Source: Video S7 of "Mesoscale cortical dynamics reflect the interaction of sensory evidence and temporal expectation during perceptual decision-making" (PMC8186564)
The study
Head-fixed mice watch a drifting grating whose speed fluctuates every 50 ms around a mean, and lick for reward when the speed shows a sustained increase. The authors image calcium across the dorsal cortex to study how sensory evidence is processed before a choice.

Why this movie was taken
It isolates responses to brief speed fluctuations in the baseline period, before any sustained change. Six trained Camk2a-tTA; tetO-GCaMP6s mice (calcium sensor in excitatory cortical neurons), stationary version of the task; frames less than 1 s before early licks or wheel movements were excluded. These are averaged maps, not raw video. Left: slow pulses; right: fast pulses (the published caption gives the opposite order; the frame labels are followed here). Pulses are at least 1.5 SD below or above mean speed; the response to near-mean speeds is subtracted. Colour: z-scored fluorescence, red above and blue below that reference, range ±0.05. Black lines: Allen atlas area borders. Clock: ms relative to the pulse. Playback 0.25× speed. Scale bar 1 mm.

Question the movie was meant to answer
Does activity in the dorsal cortex change after slow or fast pulses, where, when, and in which direction?

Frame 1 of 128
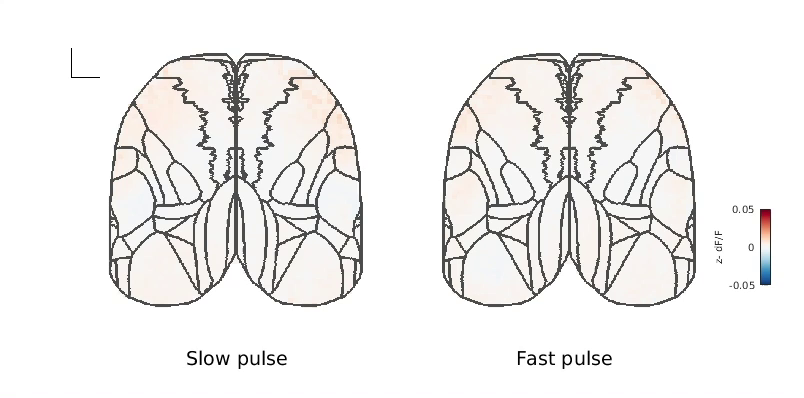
The excitatory neurons of the dorsal cortex are close to their reference state here, with no organised response to either pulse. Each map spans both hemispheres, from primary visual cortex (V1) at the back, ringed by higher visual areas, through retrosplenial cortex along the midline and somatosensory cortex at the sides, to primary and secondary motor cortex in front. Motion of the grating normally reaches V1 from the retina through the thalamus. V1 projects to higher visual areas, and from there signals can reach frontal motor cortex, where licking is prepared.

Spikes let calcium into these cells and GCaMP6s brightens, but over tens to hundreds of milliseconds, so the signal will lag and outlast a 50 ms pulse. The experiment asks how far a brief speed fluctuation travels when no lick or wheel movement is imminent, and whether slow and fast pulses push activity in opposite directions.

For now, V1 and its neighbours sit near zero in both maps. Lateral motor and mouth-related somatosensory cortex are slightly above reference, more so in the slow map, and barrel cortex is slightly below reference there. These faint, patchy offsets are probably residual ongoing activity that averaging did not cancel, since visual cortex does not share them.

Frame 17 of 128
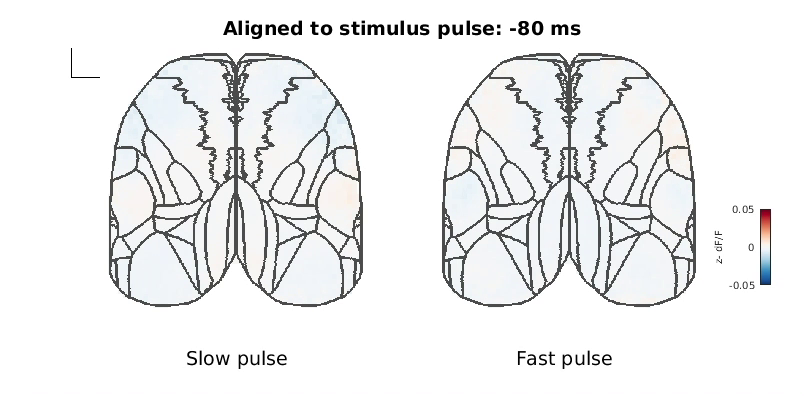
The cortex is still idling 80 ms before the pulse, and what changes here is spontaneous activity that the pulse cannot have caused. In the slow map, excitatory neurons in lateral motor and mouth-related somatosensory cortex drift from slightly above reference to slightly below between about -240 and -160 ms, on both sides, while barrel cortex ends slightly above. In the fast map, the same frontal areas dip and recover, and barrel cortex ends slightly below.

The shared territory and changing sign support residual ongoing activity rather than a fixed offset. The two hemispheres move together, as expected for networks coupled through the corpus callosum; small face or whisker movements, which the lick and wheel exclusions would not remove, may contribute.

V1 also slips barely below reference in both maps, so my earlier remark that visual cortex has no such offset was too strong. A real response must exceed these drifts, follow the pulse and probably begin in visual cortex.

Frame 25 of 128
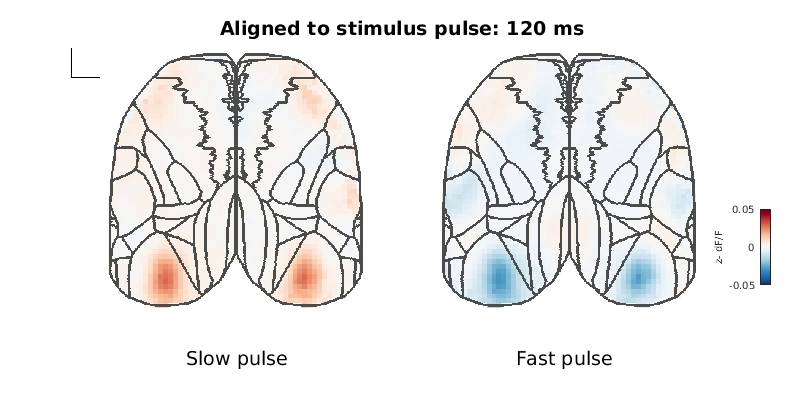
V1 now answers the pulse. Its excitatory neurons show no clear change at 40 ms, a faint one at 80 ms and a strong focal one at 120 ms, in the same part of V1 on both sides. Activity rises after pulses labelled slow and falls after those labelled fast, well beyond the earlier drifts. The lag fits retinal and thalamic transmission plus slow GCaMP6s kinetics. The focus probably marks the grating's retinotopic representation; most surrounding higher visual areas remain near reference. The fall means less activity than at near-mean speed, probably from weaker drive, though added inhibition is possible.

This sign is unexpected, because in anaesthetised mouse V1 only about half of the cells are low-pass and the median preferred rate is near 2.8 Hz (PMC7477338), above this task's 1 Hz mean. The caption's reversed order would remove the surprise, but other movies of this study support the frame labels: V1 also dips briefly after large sustained speed increases, and a separate fast-pulse map in stationary mice shows the same fall.

Lateral motor cortex also rises in the slow map, but it was recovering before V1 responded and shows no opposite change in the fast map, so a pulse response there is uncertain. Barrel cortex was already falling in the fast map by 0 ms, consistent with ongoing activity.

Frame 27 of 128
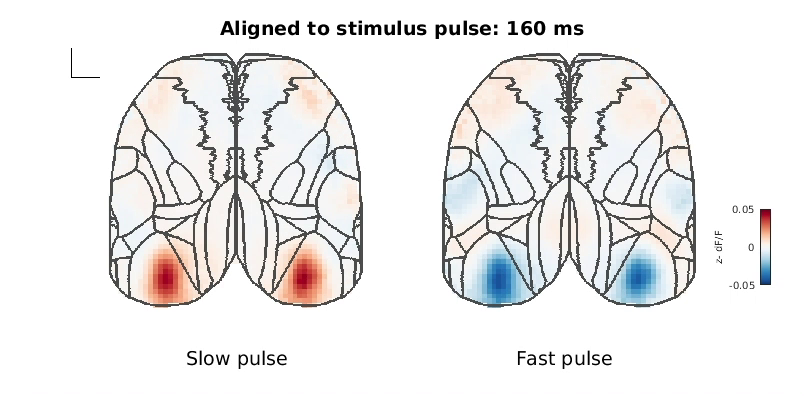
V1's excitatory neurons carry the pulse response further in the directions already set: between 120 and 160 ms, activity climbs after pulses labelled slow and falls after those labelled fast, with both foci now nearing the scale limits. A 50 ms pulse has probably ended by now, so the continued growth need not mean continued firing; GCaMP6s is still integrating calcium from earlier spikes, or from their shortfall. The roughly mirrored sizes suggest that V1 population activity follows speed deviations in both directions around the mean.

The centres stay put in V1 while their flanks strengthen and reach faintly across its medial border. That could be early recruitment of medial higher visual areas, but scattered light from V1 would look similar.

Lateral motor cortex fades slightly after slow pulses and strengthens slightly after fast ones, remaining weakly above reference in both. This weakens the case for a pulse response there. Barrel cortex stays low in the fast map, with little change.

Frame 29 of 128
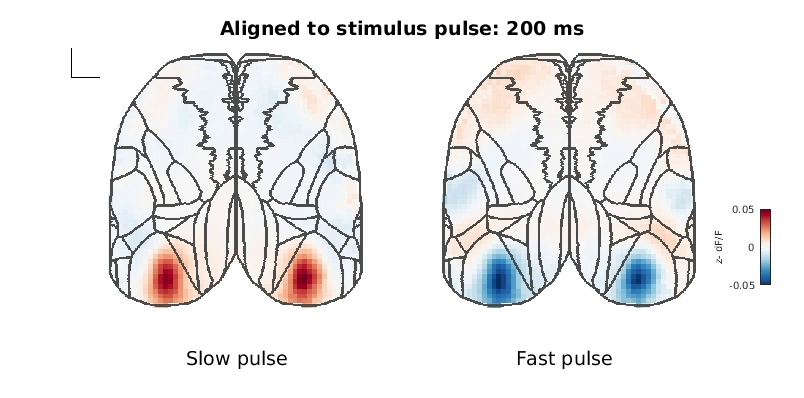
V1's excitatory population is still moving in the directions it took earlier, but more slowly. Between 160 and 200 ms the deficit after pulses labelled fast and the excess after those labelled slow each grow by about a tenth, after growing by roughly half or more in the previous 40 ms. Both are therefore probably near their turning points, though the scale limits could hide some growth at three of the four centres. Because the foci keep their place, this still looks like one retinotopic population whose GCaMP6s signal is integrating earlier spiking, or its shortfall.

Outside V1, a band of rostrolateral and anterolateral higher visual cortex between V1 and barrel cortex takes the sign opposite to V1's on both sides: above reference after fast pulses, below after slow. It is weak beside V1, but its rostrolateral part is already about three to seven times larger than any pre-pulse drift there, so a pulse response is more likely than ongoing activity. Neurons preferring faster motion, or surround inhibition around the grating's representation, could produce it.

Frontal motor cortex also diverges, strengthening after fast pulses and sinking toward or below reference after slow. This continued separation makes my case against a pulse response there less secure, but its size is still at most about twice the pre-pulse drifts.

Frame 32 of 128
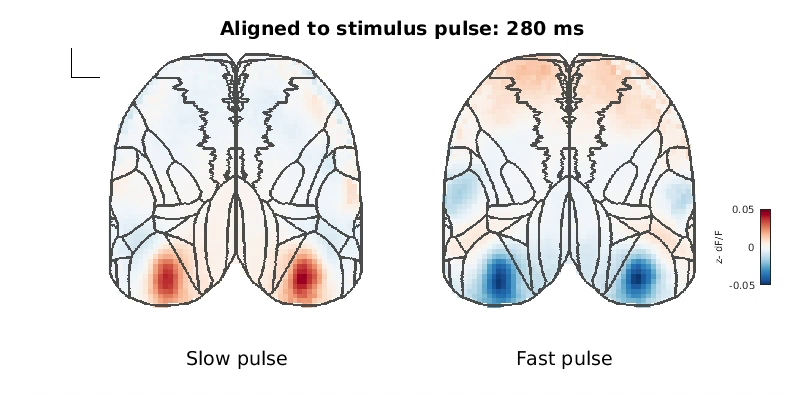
V1's two responses turn around at slightly different times. After pulses labelled slow, the excitatory population has passed its peak: its fluorescence falls from 200 to 280 ms, slightly more on one side than the other, probably as GCaMP6s releases calcium and the extra spiking has ended. After pulses labelled fast, the deficit creeps lower until 240 ms, then begins to shrink at both centres by 280 ms, while its medial flank is still deepening. Recovery from a deficit needs calcium to build up again, which could make it slower, but lingering network suppression is also possible.

Medial visual areas and retrosplenial cortex tilt faintly with V1's sign, below reference after fast pulses and slightly above after slow. This suggests weak medial spread, though scattered light remains possible near V1.

Frontal motor cortex strengthens steadily after fast pulses, increasingly in its anteromedial, secondary motor part on both sides, while staying slightly below reference after slow. This ordered growth, later than V1's and now about four times the pre-pulse drifts, makes a pulse response probable. The rostrolateral and anterolateral visual band persists with its opposite sign; barrel cortex stays low after fast pulses.

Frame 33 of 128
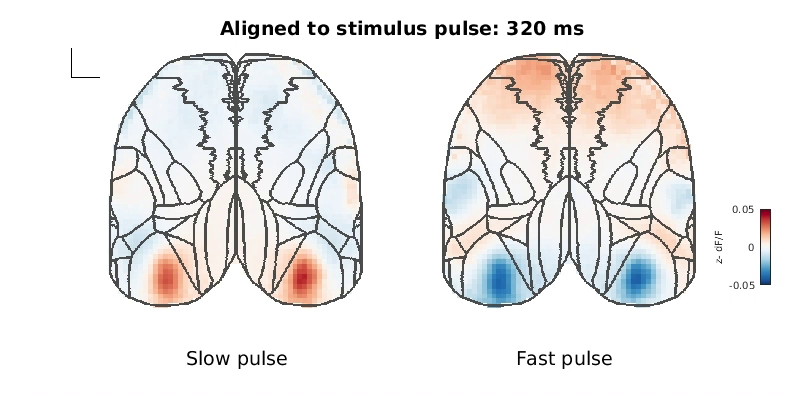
V1 is now clearly returning to reference after both pulses. After those labelled fast, the recovery that began by 280 ms speeds up at both centres, probably as normal drive lets GCaMP6s calcium build up again. After those labelled slow, the excess keeps fading, so the deficit turned around about 40 ms later but is not a lasting shutdown.

Frontal motor cortex does the opposite after fast pulses: its excitatory neurons strengthen further in secondary motor cortex on both sides, and the rise reaches back through primary motor cortex. Growth while V1 recovers cannot be a scaled copy of V1's signal, and it far exceeds the pre-pulse drifts, so a delayed pulse response is likely. Its sign opposes V1's focus but matches the rostrolateral visual band, which changed earlier and could pass it on; disinhibition, or V1 neurons tuned to faster motion, are other routes. Small movements are a weaker explanation, since in recordings from this task such pulses triggered no consistent face or wheel movement (PMC11499283). After slow pulses, the same areas stay only slightly below reference.

Anterior retrosplenial cortex drifts back to reference after fast pulses, and barrel cortex's dip weakens slightly.

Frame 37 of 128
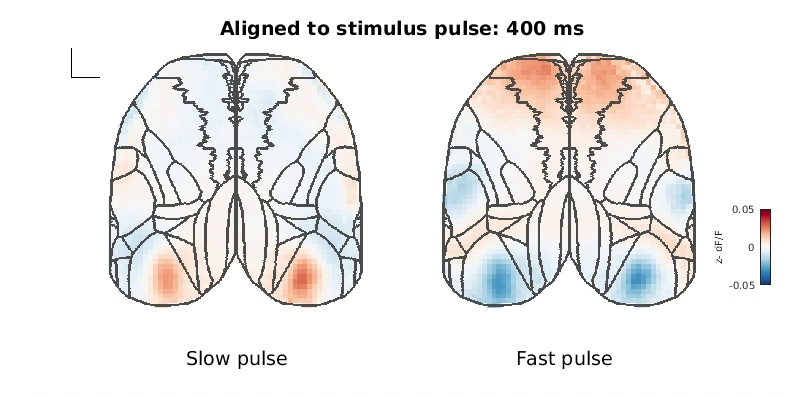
V1's excitatory population is relaxing toward reference from both sides. Between 320 and 400 ms its deficit after pulses labelled fast shrinks step by step at both centres, while the excess after those labelled slow keeps fading, still stronger in one hemisphere. Neither focus moves. Since both responses now decay smoothly, GCaMP6s kinetics and a return to normal firing are probably enough to explain them, which weakens the case for lingering suppression.

Frontal motor cortex stays active after fast pulses, but its growth is levelling off. Secondary motor cortex gains until about 360 ms and then roughly holds, while lateral motor cortex slips back toward reference, so activity concentrates anteromedially. Holding while V1 recovers further supports a separate, delayed response, although small movements could contribute. After slow pulses, the frontal areas return close to reference, with no matching opposite response.

The anterolateral visual band persists. Barrel cortex remains low after fast pulses, so the slight weakening I noted earlier did not continue.

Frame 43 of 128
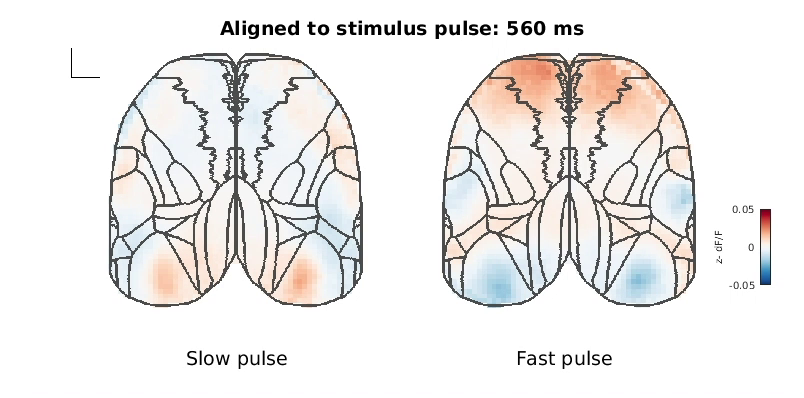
V1's excitatory neurons keep relaxing toward reference while frontal motor cortex holds its activity, so the two responses now differ in duration as well as sign. Between 400 and 560 ms the V1 deficit after pulses labelled fast shrinks steadily at both centres, and the excess after those labelled slow fades more gently, leaving the hemispheres more alike. Both V1 responses halved within about 190–240 ms of their extremes. That is at the quick end for GCaMP6s, which in mouse V1 cells takes on average 360–510 ms to halve but varies widely (PMC4177405), so calcium clearance leaves little room for prolonged extra firing or suppression.

Secondary motor cortex does not decline after fast pulses: it has stayed near its maximum since about 360 ms, nearly as long as V1 took to halve. Such a plateau suggests continued firing, which recordings from this task also found in frontal motor cortex for several hundred milliseconds after fast pulses (PMC11499283). It could be a lingering trace of evidence favouring a lick, though small movements remain possible. Adjoining primary motor cortex also stays raised, so the anteromedial narrowing I described did not continue. After slow pulses, frontal areas remain near reference.

Barrel cortex's dip after fast pulses now weakens, mainly in one hemisphere, like a passing drift.

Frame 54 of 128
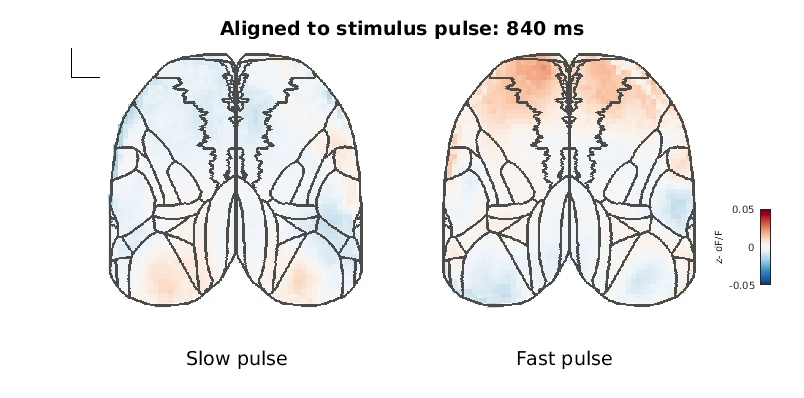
V1's excitatory neurons have nearly returned to reference, while frontal motor cortex still carries a trace of the fast pulse. Between 560 and 840 ms, V1's deficit after pulses labelled fast and its excess after those labelled slow both shrink to roughly half, as expected if firing is back to normal and GCaMP6s calcium is settling.

After fast pulses, secondary motor cortex declines only slightly, and adjoining primary motor cortex weakens mainly in one hemisphere. Outlasting V1's recovery, this probably needs some continued firing, perhaps through recurrent circuits. Because frames within 1 s of early licks or wheel movements were excluded, imminent action is an unlikely cause, though face movements are not ruled out.

Rostrolateral visual cortex behaves differently in the two maps: its rise after fast pulses fades to near reference, while its deficit after slow pulses persists, most clearly in one hemisphere.

After slow pulses, motor cortex sinks faintly below reference on both sides from about 600 ms. I earlier saw no opposite frontal response; this could be a weak, late one, but its size and diffuse spread resemble ongoing drift. Retrosplenial cortex's brief rise and fall after fast pulses, and the barrel dip's weakening and partial return, also look like drift.

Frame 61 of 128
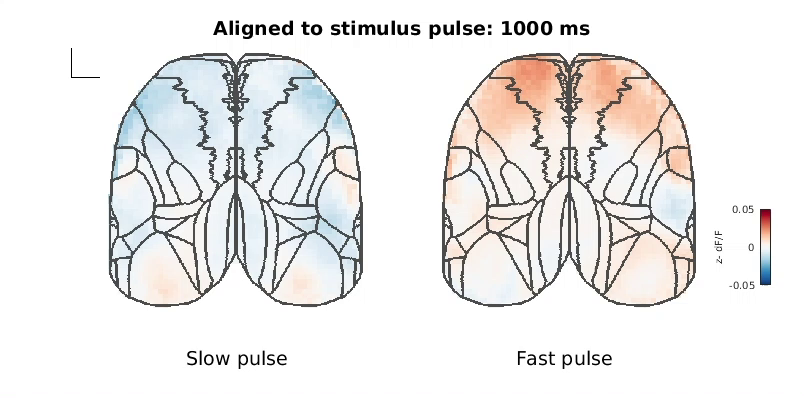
V1's excitatory neurons have essentially finished responding to the pulse, while motor cortex still separates fast from slow. Between 840 and 1000 ms the deficit after pulses labelled fast disappears, leaving one V1 barely below reference and the other barely above, and the excess after those labelled slow fades further, as expected from calcium settling.

After fast pulses, secondary motor cortex climbs back to about its earlier plateau on both sides, and activity widens slightly into primary motor and mouth-related somatosensory cortex. Calcium clearance alone cannot do this, so some firing must continue or be renewed. After slow pulses, lateral motor cortex sinks below reference on both sides, mostly after 920 ms. The opposite signs could reflect evidence that raises or lowers the tendency to lick, but this territory also drifted before the pulse.

I called imminent action unlikely, but if the exclusion applied to pulse times, licks could begin around 1 s after a pulse, and their preparation could contribute here.

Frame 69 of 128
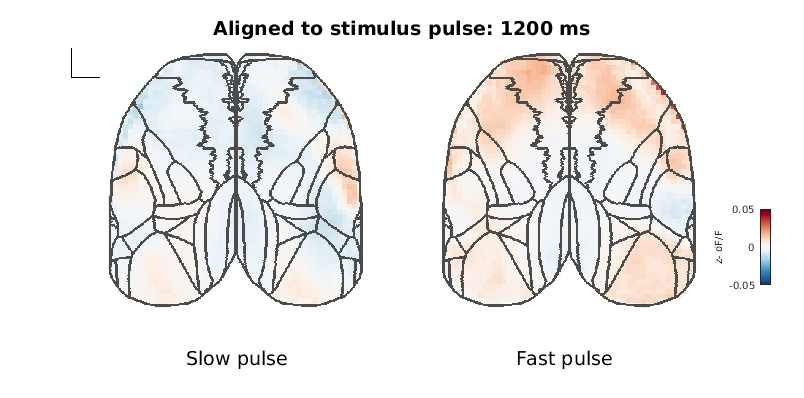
V1 no longer distinguishes the two pulses. After those labelled slow, the remaining focal excess flattens into a faint, diffuse one. After those labelled fast, V1 rises slightly above reference on both sides, more in one hemisphere. This rise is broad and lacks the original foci, so it looks more like ongoing activity than a response of the same retinotopic population, though a weak rebound is possible.

Frontal motor cortex still carries the fast-pulse trace, strongest in secondary motor cortex, but it declines gently overall after about 1040 ms. Firing that supported it is probably waning as calcium clears. Lick preparation beginning after 1 s should make this activity grow, so the decline weakens that explanation.

After slow pulses, the motor deficit weakens by 1080 ms, returns by 1120–1160 ms and weakens again by 1200 ms, with part of one primary motor cortex edging above reference. This waxing and waning makes drift more likely than the opposite-signed evidence signal I suggested.

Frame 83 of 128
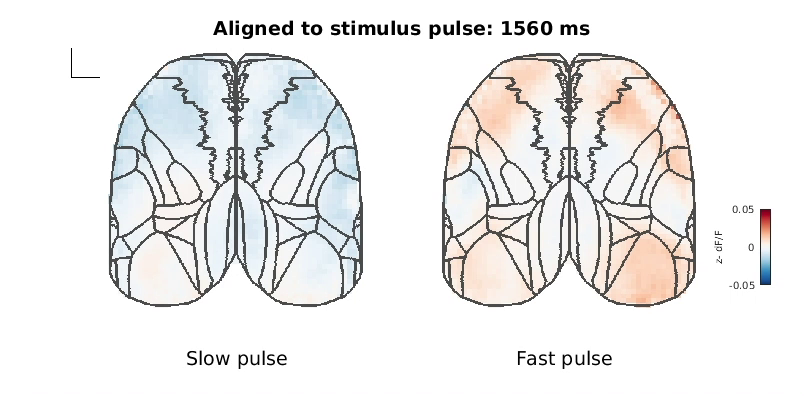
The cortex is now dominated by slow, broad fluctuations in excitatory activity rather than by an identifiable answer to the pulse. After pulses labelled fast, V1 climbs until about 1440 ms, more in one hemisphere, then eases slightly there and by about half in the other. The rise fills V1 and reaches neighbouring visual areas, while retrosplenial cortex briefly edges above reference and slips back. This late, lopsided and shared rise weakens the rebound explanation; a change in arousal or small movements is more likely.

Secondary motor cortex still carries the fast-pulse trace but fades on both sides after about 1440 ms, probably as the supporting firing wanes.

After slow pulses, the motor deficit is weak near 1320 ms, then deepens on both sides from 1440 to 1560 ms, while mouth-related somatosensory cortex sinks with it and nose-related cortex beside it falls from above reference to below. This second deepening, far too late for slow GCaMP6s decay to explain, looks like drift. It now approaches the fast trace in size, so the trace's continuity since about 200 ms, not its size, is the better evidence that the pulse started it.

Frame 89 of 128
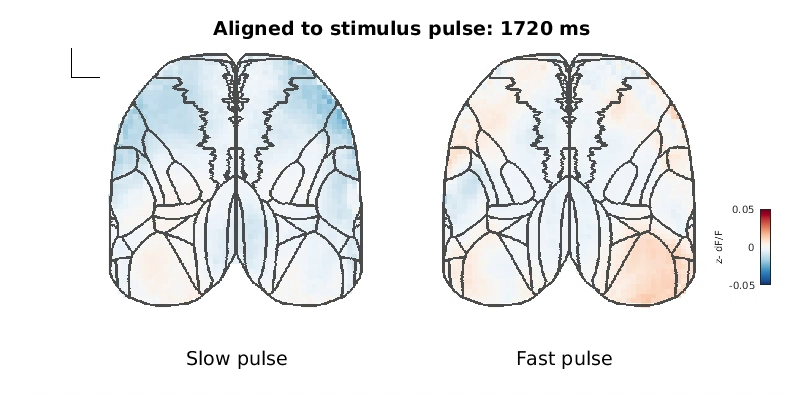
Frontal motor cortex has lost the fast-pulse trace. Secondary motor cortex weakens on both sides, mostly between 1640 and 1720 ms, until its average sits just below reference with only faint patches above it. This drop is faster than GCaMP6s clearance usually allows, so firing has probably dipped below its reference rate. Medial and one-sided V1 activity and barrel cortex sink over the same period, so a cortex-wide downward fluctuation probably hastens the end of the trace. The other V1 stays clearly raised, still broad and lopsided, as expected of ongoing activity.

After slow pulses, the motor deficit deepens on both sides, most sharply in lateral motor and adjoining mouth-related somatosensory cortex of one hemisphere from 1600 ms, while V1 barely changes. It now exceeds the fast trace. Growing this late without a visual signal, it fits drift or altered orofacial movement better than memory of the pulse. Fewer pulses may also contribute at long delays, making the averages noisier.

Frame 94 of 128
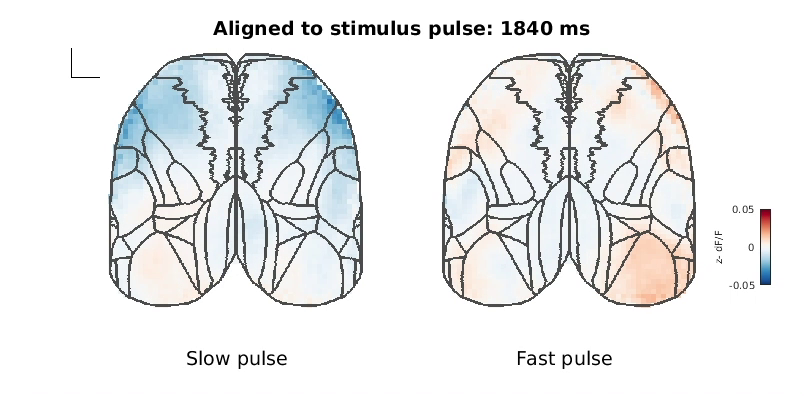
Lateral motor and mouth-related somatosensory cortex fall further below reference after slow pulses, in a late step with no visual trigger. The deficit changes little until 1800 ms while retrosplenial and visual areas lift slightly toward or above reference. By 1840 ms it deepens on both sides, and those posterior areas slip back. GCaMP6s clears too slowly for such a step to mark the end of earlier firing cleanly. A cortex-wide dip, strongest in orofacial territory, is more likely, probably from altered face movements, or from a changing set of pulses contributing to the average at this delay.

After fast pulses, secondary motor cortex stays near reference on average. Its faint patches are only slightly stronger than the pre-pulse drifts, so they no longer give a trace that can be tied to the pulse. Lateral motor cortex rises along one hemisphere's edge, opposite to the slow map. This one-sided late rise looks more like ongoing activity than a renewed pulse response. The raised V1 stays broad and lopsided, and barrel cortex's dip weakens in one hemisphere, also consistent with drift.

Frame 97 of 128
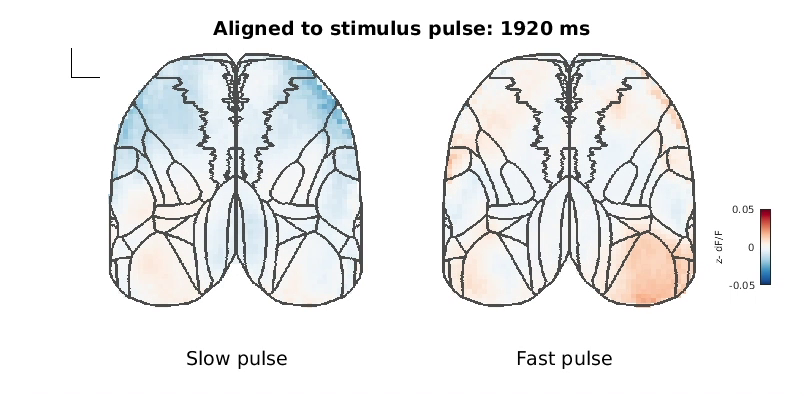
Motor cortex is climbing back toward reference after slow pulses, which shows the late deepening was a passing dip. Recovery starts by 1880 ms in one hemisphere, while the other's lateral edge, next to mouth-related somatosensory cortex, stays low. By 1920 ms the deficit has eased on both sides, though it remains strongest at that edge. Renewed firing can refill GCaMP6s calcium faster than the sensor clears it, so a rebound this quick is plausible. V1 gives no matching signal, so ongoing activity or relaxing face movements remain the likeliest causes. Parietal and limb somatosensory areas edge up too, but retrosplenial cortex sinks slightly, so the recovery is not cortex-wide.

After fast pulses, the lateral motor rise on the same edge fades by 1920 ms, as expected of the ongoing activity I suspected. Secondary motor cortex keeps its faint patches, now too weak to tell from drift. The lopsided V1 elevation holds, still broad and without the original focus.

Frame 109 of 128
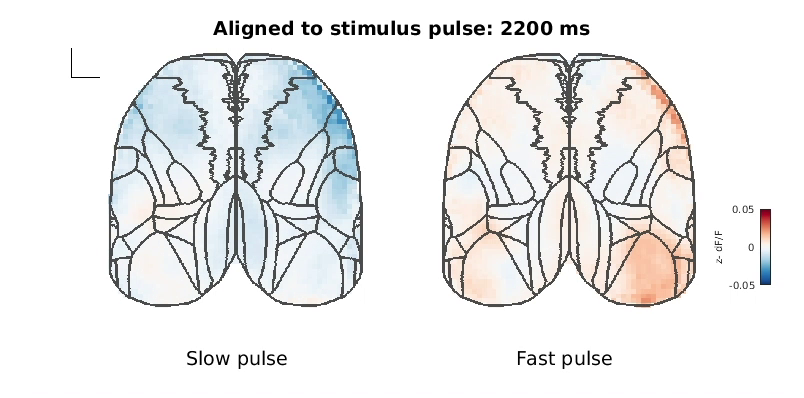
Frontal motor cortex now fluctuates in both maps without an identifiable link to the pulse. After fast pulses, secondary motor cortex hovers around reference and dips slightly below it by 2040 ms, mainly in one hemisphere. Because it had already reached reference by 1720 ms, the faint, broad rises at 2120 and 2200 ms, with a drop between them, look like ongoing activity rather than evidence still being held.

After slow pulses, the recovery I described lasts only until about 1960 ms. The motor deficit returns on both sides by 2040 ms, then eases in one hemisphere while deepening along the other's lateral edge by 2200 ms. Mouth-related somatosensory and barrel cortex on that side also sink, so altered face or whisker movements are plausible, though these would not easily explain the asymmetry. The extreme lateral rim changes abruptly and patchily, so edge noise probably exaggerates it.

V1 stays lopsidedly raised after fast pulses and settles close to reference after slow ones, with no focal response in either.

